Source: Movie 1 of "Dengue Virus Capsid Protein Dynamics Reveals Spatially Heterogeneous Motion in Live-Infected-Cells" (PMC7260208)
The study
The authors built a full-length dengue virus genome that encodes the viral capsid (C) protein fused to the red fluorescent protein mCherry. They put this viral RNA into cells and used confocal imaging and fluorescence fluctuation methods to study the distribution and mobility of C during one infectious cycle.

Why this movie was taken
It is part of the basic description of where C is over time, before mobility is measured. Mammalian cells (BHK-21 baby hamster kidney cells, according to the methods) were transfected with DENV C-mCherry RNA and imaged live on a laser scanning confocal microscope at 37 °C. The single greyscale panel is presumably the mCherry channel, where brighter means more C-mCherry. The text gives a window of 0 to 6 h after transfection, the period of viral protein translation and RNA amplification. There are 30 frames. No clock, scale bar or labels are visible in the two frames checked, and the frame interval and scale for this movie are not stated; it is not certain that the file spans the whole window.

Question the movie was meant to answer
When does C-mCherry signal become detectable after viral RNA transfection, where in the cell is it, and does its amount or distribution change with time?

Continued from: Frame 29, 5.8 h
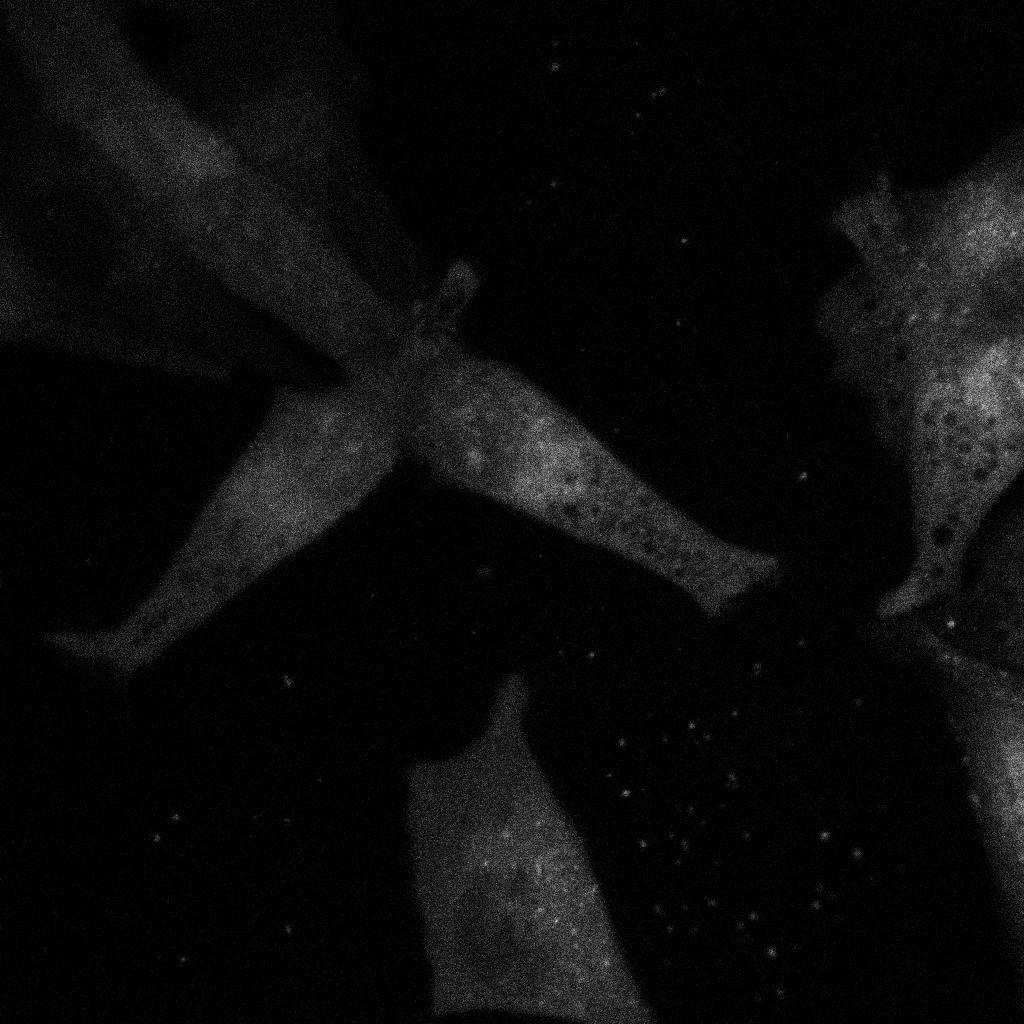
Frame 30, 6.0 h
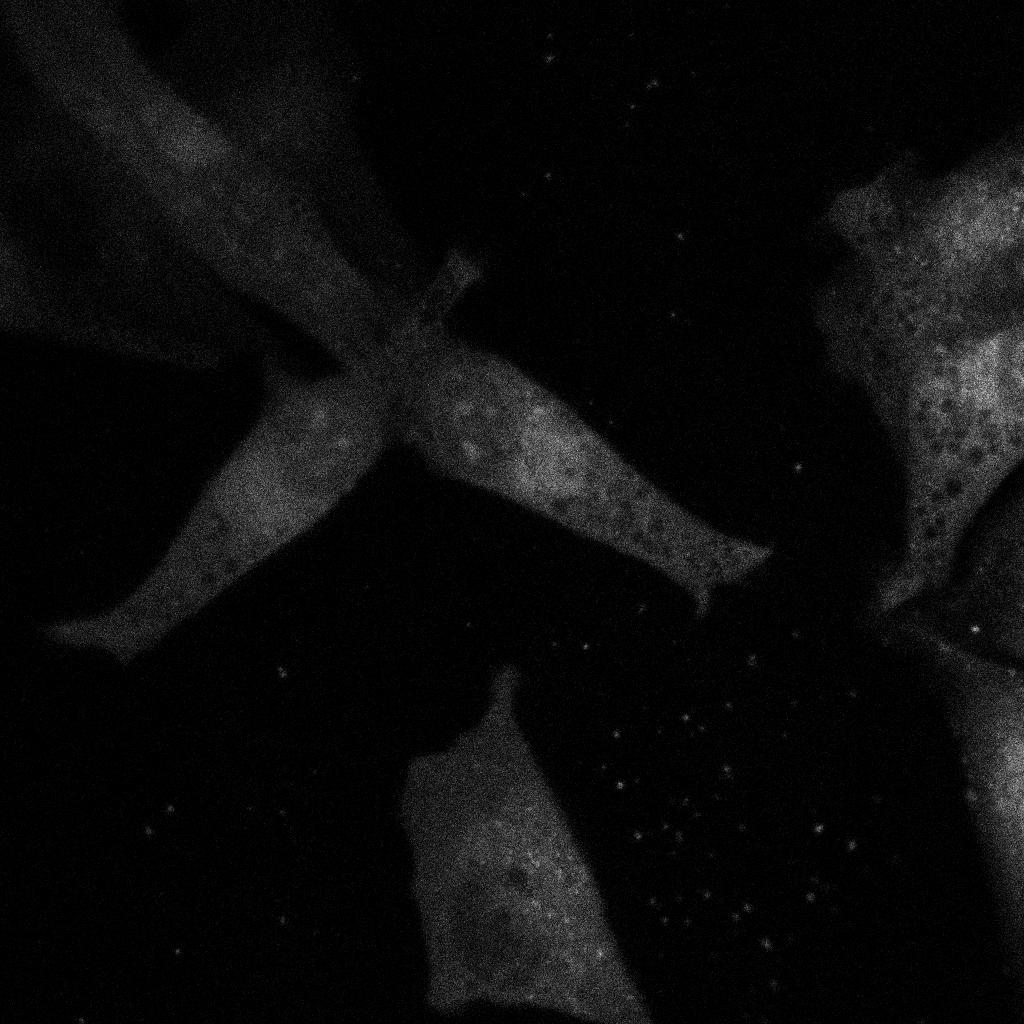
The cells end the window still reshaping their edges, and the pool that is probably C-mCherry does not change measurably in this last step. It now stands at about 1.8–2.9 times its level around 1 h, highest beside the presumed nuclei, whereas particles on the dish have gained only about a quarter; most of the rise therefore belongs to the cells. In both cells of the pair, the soft patches sit more plainly inside a dim, rounded area bordered by brighter cytoplasm. That strengthens the reading of nucleoli in a nucleus, where C may be held, although nucleolar autofluorescence could look similar.

The forked process loses its broad end: one corner sharpens to a point and the other shrinks to a thin spike, as expected when a lamella withdraws from its anchored tips. The left cell broadens its sideways process and raises a faint projection toward the overlying neighbour. The upper edge cell loses a finger.

The compartments remain unrimmed, including one in the lower cell, faint since about 5.4 h and now sharp. One bright particle beside the edge cells moves against the shared field drift, so it is probably cell-borne cargo, perhaps endosomal.

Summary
Transfected dengue RNA can be translated directly at the ER, and C-mCherry glows only after its fluorophore matures. At 0 h the BHK-21 cells show only faint haze, which rises modestly over the first three time points. Cell bodies and puncta sharpen between 0.4 and 0.8 h because noise falls everywhere; this is an imaging change, not onset of expression. From 0.8 h the diffuse signal climbs gradually in every followed cell, commonly 10–25% per 0.8 h, reaching about 1.8–2.9 times its early level by 6.0 h. It slows late in most cells but not in the compartment-rich edge cell. Soft patches are recognisable in the pair by 1.2–1.7 h and lie within dim, probably nuclear areas by 6.0 h, so they are probably nucleoli; they brighten mainly in step with their surroundings. Rimless, signal-free compartments are present from 0.8 h in one edge cell and later multiply and enlarge in others. Throughout, the cells extend, fork and withdraw processes, probably by actin remodelling, so they remain active while the pool grows.

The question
The movie gives no secure onset time, because the imaging changes early and some haze is there from the start. It does show that the amount increases: a steady, roughly two- to threefold rise from about 1 to 6 h. Particles on the dish gain only about a quarter and the empty background does not rise, so gain alone cannot explain it. Accumulating C-mCherry is the simplest cause, but autofluorescence, including light-induced autofluorescence, and cell thickness remain possible. The signal is mainly diffuse in cytoplasm, strongest beside presumed nuclei, with probable nucleolar signal in the pair. One patch in the right cell outgrows its surroundings after 4.1 h; otherwise the distribution changes little. No droplet coat appears. An untransfected control and a stable focal plane would be needed.

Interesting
Vacuole-like compartments multiply as the diffuse pool grows (1.7 versus 6.0 h). Endosomes or lysosomes may be swelling after transfection or under repeated illumination. The compartments are clear; their identity and cause are uncertain. In other work, C coats lipid droplets in BHK cells fixed two days after infection (PMC2760139), so a missing coat at 6 h does not exclude droplets. Label endosomes, lysosomes and droplets, and compare untreated, mock and non-replicating-RNA cells.

Presumed nucleolar patches appear in the pair and the spindle-shaped neighbour, but not in the lower cell's probable nucleus. Capsid entry might vary with RNA dose or cell-cycle stage, or the optical section may miss them. I am moderately confident they are nucleolar, less so that they contain C. Use DNA and fibrillarin labels, with mCherry alone and untransfected cells as controls.

The central pair starts with presumed nuclei close to the shared border and sends processes in opposite directions; the two sets of patches then move apart, more than doubling their separation, mostly after 3.3 h. They could be recent sister cells, or neighbours polarising away from contact. The movement is visible, but kinship is a guess. Track cells from before transfection and label centrosomes and actin, with and without viral RNA.

